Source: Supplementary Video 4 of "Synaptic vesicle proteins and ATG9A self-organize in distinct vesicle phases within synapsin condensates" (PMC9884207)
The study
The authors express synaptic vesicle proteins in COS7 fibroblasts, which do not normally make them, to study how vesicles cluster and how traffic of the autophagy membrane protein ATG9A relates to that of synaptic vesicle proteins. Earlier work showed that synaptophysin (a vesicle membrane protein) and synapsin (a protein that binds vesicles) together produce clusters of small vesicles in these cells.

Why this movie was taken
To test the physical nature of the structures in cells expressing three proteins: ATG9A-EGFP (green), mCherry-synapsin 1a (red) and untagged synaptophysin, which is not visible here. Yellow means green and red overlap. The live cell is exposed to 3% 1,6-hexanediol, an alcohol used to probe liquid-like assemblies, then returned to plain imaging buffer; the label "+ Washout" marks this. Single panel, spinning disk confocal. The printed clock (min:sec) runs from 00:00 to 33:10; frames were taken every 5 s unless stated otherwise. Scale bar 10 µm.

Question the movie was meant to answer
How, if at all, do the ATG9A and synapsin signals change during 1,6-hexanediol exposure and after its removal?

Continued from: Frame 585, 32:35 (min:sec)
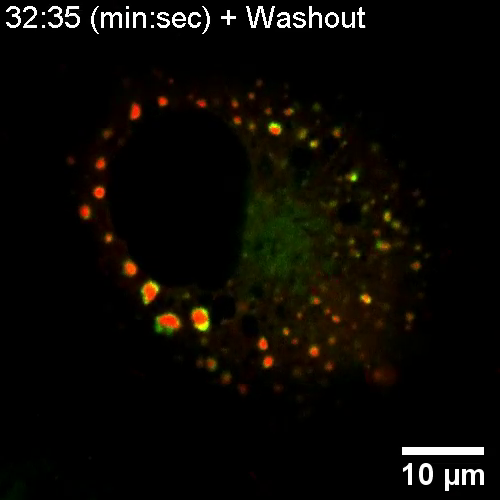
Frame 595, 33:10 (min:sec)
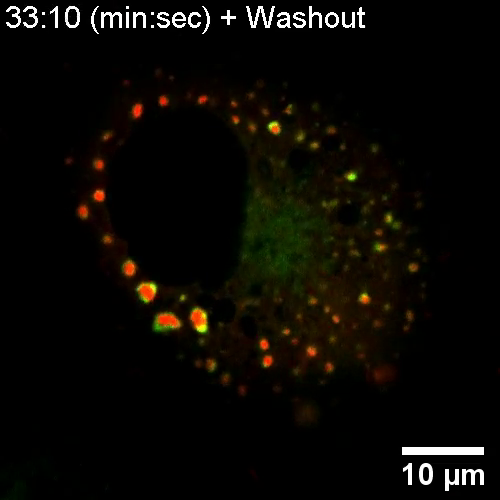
The condensates end the movie still fluid, changing shape without a clear new fusion. The nuclear-edge droplet pulls in its tapered tip and is compact with an ATG9A rim by 33:10, so its stretching was temporary and surface tension probably restored it. The partner beside the dark organelles instead lengthens, with ATG9A massed mainly at one end, while the capped body stays flattened with ATG9A along one flank.

At the cell edge, a third faint lobe swells from about 32:45 while the second persists. It carries weak synapsin with proportionally more ATG9A than the first lobe did, so this probable bleb may hold scattered vesicles as well as soluble synapsin.

Overall, hexanediol dispersed synapsin from most clusters within seconds, from the largest over a minute or more, and most ATG9A over minutes; washout restored both, with synapsin-rich cores and ATG9A rims or caps again. That supports liquid-like condensates with two partly immiscible vesicle phases. Perinuclear ATG9A persisted throughout, as expected of conventional membrane, and one ATG9A-rich cluster resisted full dispersal.

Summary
In this COS7 cell, synapsin probably holds small vesicles together through many weak contacts, forming droplets with synapsin-rich cores and, over much of the cell, ATG9A-rich rims or caps. The unseen core vesicles presumably carry synaptophysin. Hexanediol weakened those contacts from about 00:25. Synapsin left small clusters within seconds and drained from the largest over a minute or more, while ATG9A blurred, mixed and dispersed more slowly, mostly by about 02:20. From 03:35 to the last exposed frame at 04:30 both proteins were largely dispersed, ATG9A mainly on its original side of the nucleus, except for one compact ATG9A-rich cluster and the diffuse perinuclear pool, probably Golgi or endosomal membrane.

In the first washout frame, at 04:35, small droplets had condensed across the cell, and by 05:35–06:10 many had re-sorted into cores and rims. They then coarsened until at least 30:00 by meeting, fusing and rounding, joining synapsin cores while displacing ATG9A to one side. At 33:10 the droplets were still changing shape. The largest covered about 5 µm², against 20 µm² for the largest original cluster, and there were somewhat more of them.

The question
The movie answers this clearly for this cell. Both signals dispersed in hexanediol and re-formed together after washout: compact clusters at 00:00, near-complete dispersal at 03:35, and cores with ATG9A rims or caps again at 14:40, 23:05 and 33:10. Synapsin dispersed faster (00:25–01:05) and more completely than ATG9A.

Recovery was incomplete in size and layout: synapsin haze cleared across the nucleus but stayed above its starting level on the ATG9A-pool side, where late edge thickening may contribute. Reversibility plus fusion and rounding (for example 07:25–08:55 and 21:45–25:05) supports liquid-like behaviour better than hexanediol sensitivity alone. Clusters made with synaptophysin and synapsin alone also disperse reversibly in hexanediol and fuse (PMC7801664). The movie cannot show vesicles, synaptophysin or molecular contacts, and it includes no buffer-exchange control.

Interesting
1. ATG9A repeatedly returns to rims or caps, suggesting a vesicle phase that only partly wets the core. I am fairly confident of the sorting, less so of this mechanism, because droplets also rotate. Later work places ATG9A and synaptophysin on separate vesicles, yet finds them mixed on giant endosomes (PMC11367939), so what sorts the phases is open. Labelling synaptophysin, correlative electron microscopy and photobleaching of each region would test it.

2. Droplets differ by region both before and after hexanediol: those across the nucleus hold little ATG9A at 00:00 and again after washout, while many on the ATG9A-pool side are rich in it. About four minutes of dispersal did not even this out, so ATG9A vesicles probably move only locally, or are supplied near that pool. The pattern is clear, its cause uncertain. Photoconverting ATG9A in one region and varying exposure time would help.

3. The resistant ATG9A-rich cluster lies where an ATG9A-rimmed droplet stood at 00:00, and later regains synapsin. It may be a stiffer or differently tethered vesicle phase, or include an endosome. Confidence is low, from one example. Endosome and autophagy markers, electron microscopy and higher hexanediol doses could separate these.

